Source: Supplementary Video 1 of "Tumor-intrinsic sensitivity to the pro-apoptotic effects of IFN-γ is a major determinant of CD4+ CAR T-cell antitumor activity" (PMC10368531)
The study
The authors treat mice carrying B-cell tumours with CD4+ CAR T cells and use intravital two-photon imaging, with other assays, to study how these T cells act on tumours.

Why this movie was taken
It illustrates how tumour cell death is scored in living bone marrow. C57BL/6 mice were sublethally irradiated, injected with pro-B tumour cells carrying a FRET-based caspase 3 reporter, given GFP-expressing CD4+ CAR T cells 6 days later, and imaged 2-3 days after that. CAR T cells are green, live tumour cells white, and apoptotic tumour cells (FRET loss) blue. Example clips are shown one after another, with title cards; the first card reads "Direct killing". Events are called direct or indirect according to whether CAR T cell contact is detected before FRET loss. White or red circles mark tumour cells chosen by the authors. Frames are maximum projections of a 30-40 µm thick volume (5 µm steps), taken about every 60 s; the printed clock appears to be hours:minutes. Scale bar 10 µm.

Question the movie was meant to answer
When a tumour cell's reporter changes, where are the CAR T cells relative to it beforehand?

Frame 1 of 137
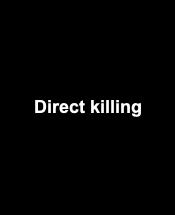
Two cell populations meet in this living mouse bone marrow: pro-B tumour cells bearing CD19 and GFP-expressing CD4+ T cells whose CAR recognises it. In other work, a CAR T cell that binds CD19 forms a synapse and can kill by releasing perforin and granzymes or by engaging death receptors such as Fas. Either route can activate caspase 3 in the target. CD4+ T cells also secrete cytokines such as IFN-γ and TNF, which can act on cells they never touch, so contact need not precede every death.

Each tumour cell carries its own death sensor. Active caspase 3 cuts the reporter, the donor and acceptor fluorophores separate, and FRET is lost. The change therefore marks commitment to apoptosis and lags the triggering signal: in melanoma cells attacked by CD8+ T cells in mice, calcium influx came tens of minutes before caspase 3 activity (PMC7681101). That is why the preceding contact history matters. The history has limits: cells at different depths can overlap in a projection and seem to touch, brief contacts between scans can be missed, and contact alone does not prove the T cell delivered the lethal signal.

No cells are visible yet. The card "Direct killing" gives the authors' classification of the coming clips, in which CAR T cell contact should be detectable before caspase activation.

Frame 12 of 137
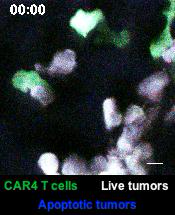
CAR T cells are already engaging tumour cells as the first clip opens, while every tumour cell still has its reporter intact, so no caspase 3 activation is evident. At the left, a CAR T cell lies broadly against a small tumour cell, its body moulded around one side, as would be expected if the CAR had bound CD19 and begun a synapse. A larger tumour cell just above trails a thin tail whose tip ends within about 1 µm of this same T cell, so it may be touching too. An elongated T cell at the right edge also abuts a tumour cell. Because these pairings exist at 00:00, their true duration is unknown, and overlap in depth remains possible.

The other tumour cells serve as a useful comparison: many are packed into a cluster with no T cell visibly touching them. The brightest T cell, with its angular outline, is probably migrating or probing; its near-white core may be saturated GFP or an overlapping tumour cell. No target is circled yet, so which contact, if any, leads to death is still open.

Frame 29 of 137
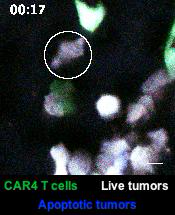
The brightest CAR T cell reaches for a tumour cell and makes what looks like a brief contact, giving the circled target a candidate trigger. By 00:09 the T cell has sent out a thin process, and from 00:12 to 00:14 its elongated body meets or nearly meets the target's near edge. It rounds back at 00:15, but the target then extends a tip that comes within about 2 µm of it at 00:16, before a gap of 3 to 4 µm opens at 00:17. This supports the earlier guess that it was probing.

The target is still FRET-positive, so caspase 3 has not detectably fired. Its new tip may have been drawn out by adhesion; its opposite tail predates this contact, so its own motility could also explain the stretch. That tail nearly touches the left CAR T cell at 00:00 to 00:01 and stays within a few micrometres of it for much of the interval up to 00:16. The target's contact history may therefore involve two T cells.

The left CAR T cell's small partner is largely hidden beneath it from about 00:06 to 00:13, then reappears FRET-positive, so prolonged proximity has not been enough so far. In the lower cluster, one tumour cell starts to shift towards FRET loss at about 00:16 to 00:17, with the nearest visible CAR T cell roughly 40 to 50 µm away; later frames must confirm it.

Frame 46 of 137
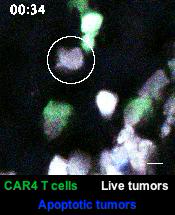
The bright CAR T cell keeps returning to the circled target rather than forming one stable synapse. It sends a fine process towards the target's tip at 00:20, comes within about 2 µm at 00:23, withdraws by 00:24, and pushes a blunt lobe onto the near edge at 00:34. The departure noted earlier was therefore only a pause. Repeated touches could add up to a lethal signal, but the target remains FRET-positive. It has shortened and lost most of its tail, which could reflect normal shape change or early injury. From about 00:29 a dimmer GFP-positive body lies behind the bright cell, either its own trailing part or a second T cell.

The left CAR T cell has stayed for 34 minutes with what is probably the same small partner, shifting around it without visible FRET loss. On the right, a CAR T cell appears to crawl along the tumour cells from one to the next, though a second cell entering from depth is possible; these cells also stay FRET-positive.

In the lower cluster the FRET-low patch has persisted and deepened, so an uncircled tumour cell there is probably dying. No CAR T cell clearly touches it: the right-hand T cell only comes to about 30 µm by 00:33, well after the shift began.

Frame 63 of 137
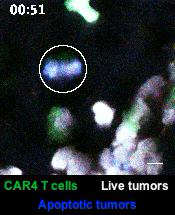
The circled tumour cell has now activated caspase 3: its reporter ratio is steady through 00:46, starts to fall at 00:47 and is mostly lost by 00:49 to 00:50. A fall of three to four minutes fits the abrupt, self-amplifying activation known from other apoptotic cells, and is quicker than the roughly 20 minutes typical of melanoma cells killed by CD8+ T cells in mice (PMC7681101).

The bright CAR T cell keeps its lobe at the target's edge from 00:34 to about 00:37 or 00:38 and is some 9 µm away by 00:39, so FRET loss begins roughly nine minutes after it leaves. That delay is compatible with a lethal signal delivered earlier, perhaps at any of its visits. However, a faint GFP signal reaches the target's upper side at 00:40 to 00:41, first continuous with dim GFP beside the bright cell, and stays there through the switch. It is probably a second, dimmer or deeper CAR T cell, or a process left by the bright one, so a T cell may be in contact when caspase 3 fires and which contact killed is unresolved.

The target put out knobs from about 00:38, before FRET loss, then became two-lobed, suggesting apoptotic blebbing, though motility or division could look similar. The left CAR T cell's partner remains FRET-positive after 51 minutes of association. In the lower cluster, the uncircled cell is distinctly FRET-low by 00:38, with the nearest CAR T cell still more than 20 µm away.

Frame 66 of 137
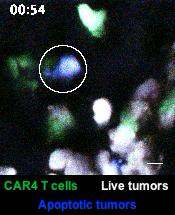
The circled tumour cell is now rounding up as it dies. Its two lobes draw into one compact FRET-low body with a thin tail by 00:54, so the earlier two-lobed shape was probably not a division. Known caspase targets include cytoskeletal proteins and ROCK1, whose cleavage is needed for forceful contraction and blebbing of apoptotic cells (PMC8087448); that probably powers this collapse.

A dim, patchy GFP signal, probably one or more CAR T cells, becomes visible at the field's edge on the left at about 00:50 to 00:51, spreads inward, and nears the target by 00:54. It arrives after FRET loss began, so this late approach cannot be the trigger. The faint GFP signal along the target's upper side persists, and the bright T cell remains separate.

In the lower cluster, tumour cells shift apart and expose the dying cell or its remnants as a small, clumpy FRET-low body, still without visible CAR T cell contact. The T cell-associated tumour cells to the left and right remain FRET-positive.

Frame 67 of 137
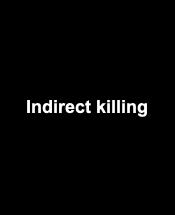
No cells are visible in this frame: the "Indirect killing" card ends the first clip and gives the authors' label for the next deaths, in which no CAR T cell contact should be detected before FRET loss.

Such deaths could come from cytokines released when CAR T cells recognise CD19 on other tumour cells. In other systems, IFN-γ spreads well beyond the secreting cell and acts through STAT1-driven transcription, which can sensitise cells to death over hours. If that operates here, the trigger could predate a clip, and the nearest T cell at FRET loss need not be its source.

"Indirect" is defined by missing contact, not by a demonstrated cytokine. A touch before recording began, activated host cells or spontaneous apoptosis could give the same picture. The uncircled FRET-low body in the first clip's lower cluster shows this ambiguity: no contact was clear, but its cause remains unknown.

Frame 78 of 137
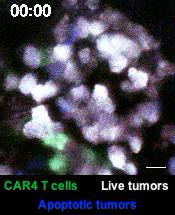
In this second patch of marrow, tumour cells far outnumber CAR T cells, and some have already lost FRET as the clip opens. The same cells appear in the study's Supplementary Video 3, labelled as IFN-γ-deficient CAR T cells in wild-type hosts. The CAR T cells here therefore cannot supply IFN-γ themselves, although host cells, or another CAR T cell cytokine such as TNF, still could act at a distance.

Most of the crowded tumour cells keep an intact reporter. Small FRET-low cells or fragments are scattered among them, including one near the top roughly 50 µm from the bright CAR T cells. Because they were FRET-low before 00:00, their contact history is unknown, and they cannot be scored as direct or indirect.

The bright CAR T cells sit at the lower left, and one abuts a tumour cell group that remains FRET-positive. Fainter GFP at the upper left, beside tumour cells and close to a dim FRET-low one, and just below the central tumour group probably marks deeper or dimmer T cells, so distance from the bright cells does not exclude contact. No target is circled yet.

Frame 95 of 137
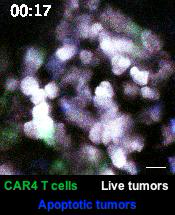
The CAR T cells are keeping selective contacts while the tumour cells around them stay alive. The bright T cell at the lower left stretches along its tumour group at 00:03, then draws in and moulds against it from 00:06, as would be expected if CAR binding to CD19 halted migration. Those tumour cells remain FRET-positive after 17 minutes of association. The second bright T cell fades within about six minutes, probably by crawling out of the imaged depth.

A fainter GFP signal emerges among the upper-right tumour cells by 00:06 to 00:09 and shifts outward along the cluster by 00:17, suggesting a T cell rising from depth. This matters for scoring: T cells can pass near cells that looked unvisited at 00:00.

No tumour cell clearly switches to FRET loss, and none is circled. The FRET-low body near the top dims, through clearance, disintegration or movement out of depth, whereas those nearer the centre persist. Intact tumour cells keep changing shape and rearranging, so neighbourhoods are not fixed.

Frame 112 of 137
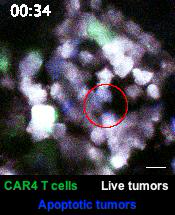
The circled tumour cell is beginning to die with no CAR T cell visibly touching it. It sits beneath a brighter, still FRET-positive neighbour and stays intact to about 00:29, dimming as it changes shape. Its reporter then drops sharply between 00:29 and 00:30 and declines more slowly to 00:34, a slower and less complete fall than in the first clip, perhaps because overlapping intact cells dilute the signal. The upper edge of the body at the circle's lower rim shifts at the same minute, so either two cells fire together or both are parts of one cell. The dark gap between them was already there at about 00:20, before caspase 3 activation.

The nearest clear GFP signal at the switch is about 20 µm away, on the lower-left tumour group; a faint GFP haze is seen about 12 µm away at 00:22. Because these CAR T cells lack IFN-γ, a signal crossing that gap would have to be another CAR T cell product, such as TNF, or come from host cells, and the neighbour's survival would imply unequal sensitivity. Spontaneous death or contact before 00:00 also remains possible.

The CAR T cells themselves are moving. The upper GFP signal sweeps along its cluster between about 00:29 and 00:34, probably a T cell migrating over or through it, and another T cell crawls along the left margin. The lower-left T cell's GFP shifts some 12 µm along its tumour group to the flank facing the target, about 17 µm away at 00:34, after FRET loss began. That group shows no clear FRET loss, though saturation could hide a small one.

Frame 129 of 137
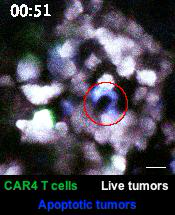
The circled tumour cell is now firmly committed to apoptosis: its FRET loss holds, deepens again from about 00:43 and never reverses, so the earlier shift was real. Its donor signal also brightens by about a quarter to 00:42, as expected if the donor fluorophore is no longer quenched, though movement into focus could contribute. The FRET-low body below deepens over the same minutes. From about 00:46 to 00:48 the target curves around the dark gap, joining that lower body into a near-ring by 00:51. Unlike the first clip's target, it has not rounded up; it may be deforming around an unlabelled host cell or gap, or two dying cells may be meeting.

No CAR T cell visibly reaches it. The lower-left T cell stays about 15 to 18 µm away on its FRET-positive group. An older FRET-low body between them loses still more by 00:36 to 00:40, but it was FRET-low from the start and cannot be scored. The upper T cell moves outward and fades. At the upper left, GFP spreads in from the left margin and gathers beside tumour cells by 00:41, probably the T cell seen crawling along that margin; it stays well over 20 µm away and comes too late to be the trigger. The record therefore fits the "indirect" label, but the adjacent bright tumour cell survives, so any diffusible signal has not killed uniformly.

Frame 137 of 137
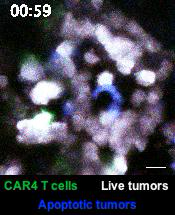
The dying tumour cell ends the clip as a thin FRET-low crescent, still without a visible CAR T cell contact. It overlaps its FRET-positive upper neighbour at 00:54 to 00:56, then by 00:58 curves smoothly around a dark space about 8 µm wide. The continuous arc, and the fact that its upper and lower parts began losing FRET in the same minute, favour one deformed cell over the two meeting cells I suggested, though overlap with the body below remains possible. A dark gap lay beneath the target before its FRET fell, so whatever fills it was not produced by the death. It could be an unlabelled host cell. Marrow macrophages clear apoptotic cells elsewhere, so engulfment is a possibility, but draping around a gap would look similar.

FRET has stayed low for about 30 minutes, consistent with irreversible reporter cleavage, while the touching neighbour survives. The lower-left CAR T cell keeps its FRET-positive group. Together the clips show contact without detected death and death without detected contact. They are compatible with a contact-independent route, and here it cannot be IFN-γ from these IFN-γ-deficient CAR T cells, but they cannot identify its signal, exclude earlier contact or rule out spontaneous death.

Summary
CD4+ CAR T cells that recognise CD19 can kill tumour cells at synapses or, in other work, act at a distance through cytokines such as IFN-γ and TNF. Either way, active caspase 3 cuts the tumour cell's reporter and FRET is lost.

In the first clip, a bright CAR T cell repeatedly touches or nearly touches the circled tumour cell (00:12–00:14, 00:16, 00:23, and 00:34 to about 00:37) and is about 9 µm away by 00:39. A fainter GFP signal caps the target from 00:40–00:41 onward. The target starts losing FRET at 00:47, loses most of it by 00:49–00:50, then rounds up by 00:54. An uncircled tumour cell in the lower cluster also loses FRET, starting at about 00:16–00:17 with no CAR T cell within roughly 40 µm. Another CAR T cell stays with what is probably the same tumour cell throughout the clip, over 50 minutes, without detected FRET loss.

The second clip is the same field as part of the study's Supplementary Video 3, so its CAR T cells lack IFN-γ. A circled tumour cell drops in FRET between 00:29 and 00:30, with the nearest clear CAR T cell about 20 µm away. The loss deepens slowly, and the cell ends as a FRET-low crescent at 00:59. The tumour cell beside it stays FRET-positive, as does the group held by the lower-left CAR T cell.

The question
The movie answers this partly. Before the first target's FRET loss, a CAR T cell came to its edge several times (frames 29 and 46), then left roughly nine minutes before the switch (frame 63). A fainter GFP signal along the target, present as FRET fell, and an early near-touch of its tail by the left CAR T cell (frame 12) leave the responsible T cell uncertain. Before the second target's loss, no CAR T cell visibly touched it (frames 95 and 112), and none did afterwards (frames 129 and 137). The positions therefore fit both labels. One circled example of each cannot show cause or frequency, and projection through depth, roughly one-minute sampling and unseen earlier contacts limit both readings.

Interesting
1. Intermittent contacts preceded death, whereas a sustained association did not. In other work, CD8+ T cells kill melanoma cells by adding up sublethal hits (PMC8410835), so brief touches may accumulate here, or the surviving partner may be resistant or only overlapping in depth. Confidence is low, with one pair of each kind. Tracking many pairs in three dimensions with a calcium reporter in the tumour cells would test this.

2. The second target died untouched although these CAR T cells cannot make IFN-γ, and its neighbour survived. TNF or another CAR T cell product, host-derived cytokine, an unseen earlier contact or spontaneous death could explain it, with neighbours differing in sensitivity. That the CAR T cells' own IFN-γ was not needed is fairly secure; the actual cause is unknown. Counting untouched deaths in tumour-bearing mice given no CAR T cells, and mixing TNF- or IFN-γ-receptor-deficient with wild-type reporter tumour cells, would help.

3. The second target curved around a dark space about 8 µm wide instead of rounding up like the first. A gap was already there before FRET loss, and the target's upper and lower parts switched in the same minute. An unlabelled host cell, perhaps a macrophage, may be engulfing it, or it may be draped around a gap. The shape is clear, engulfment is a guess. Labelling macrophages and imaging at finer depth steps would distinguish these.

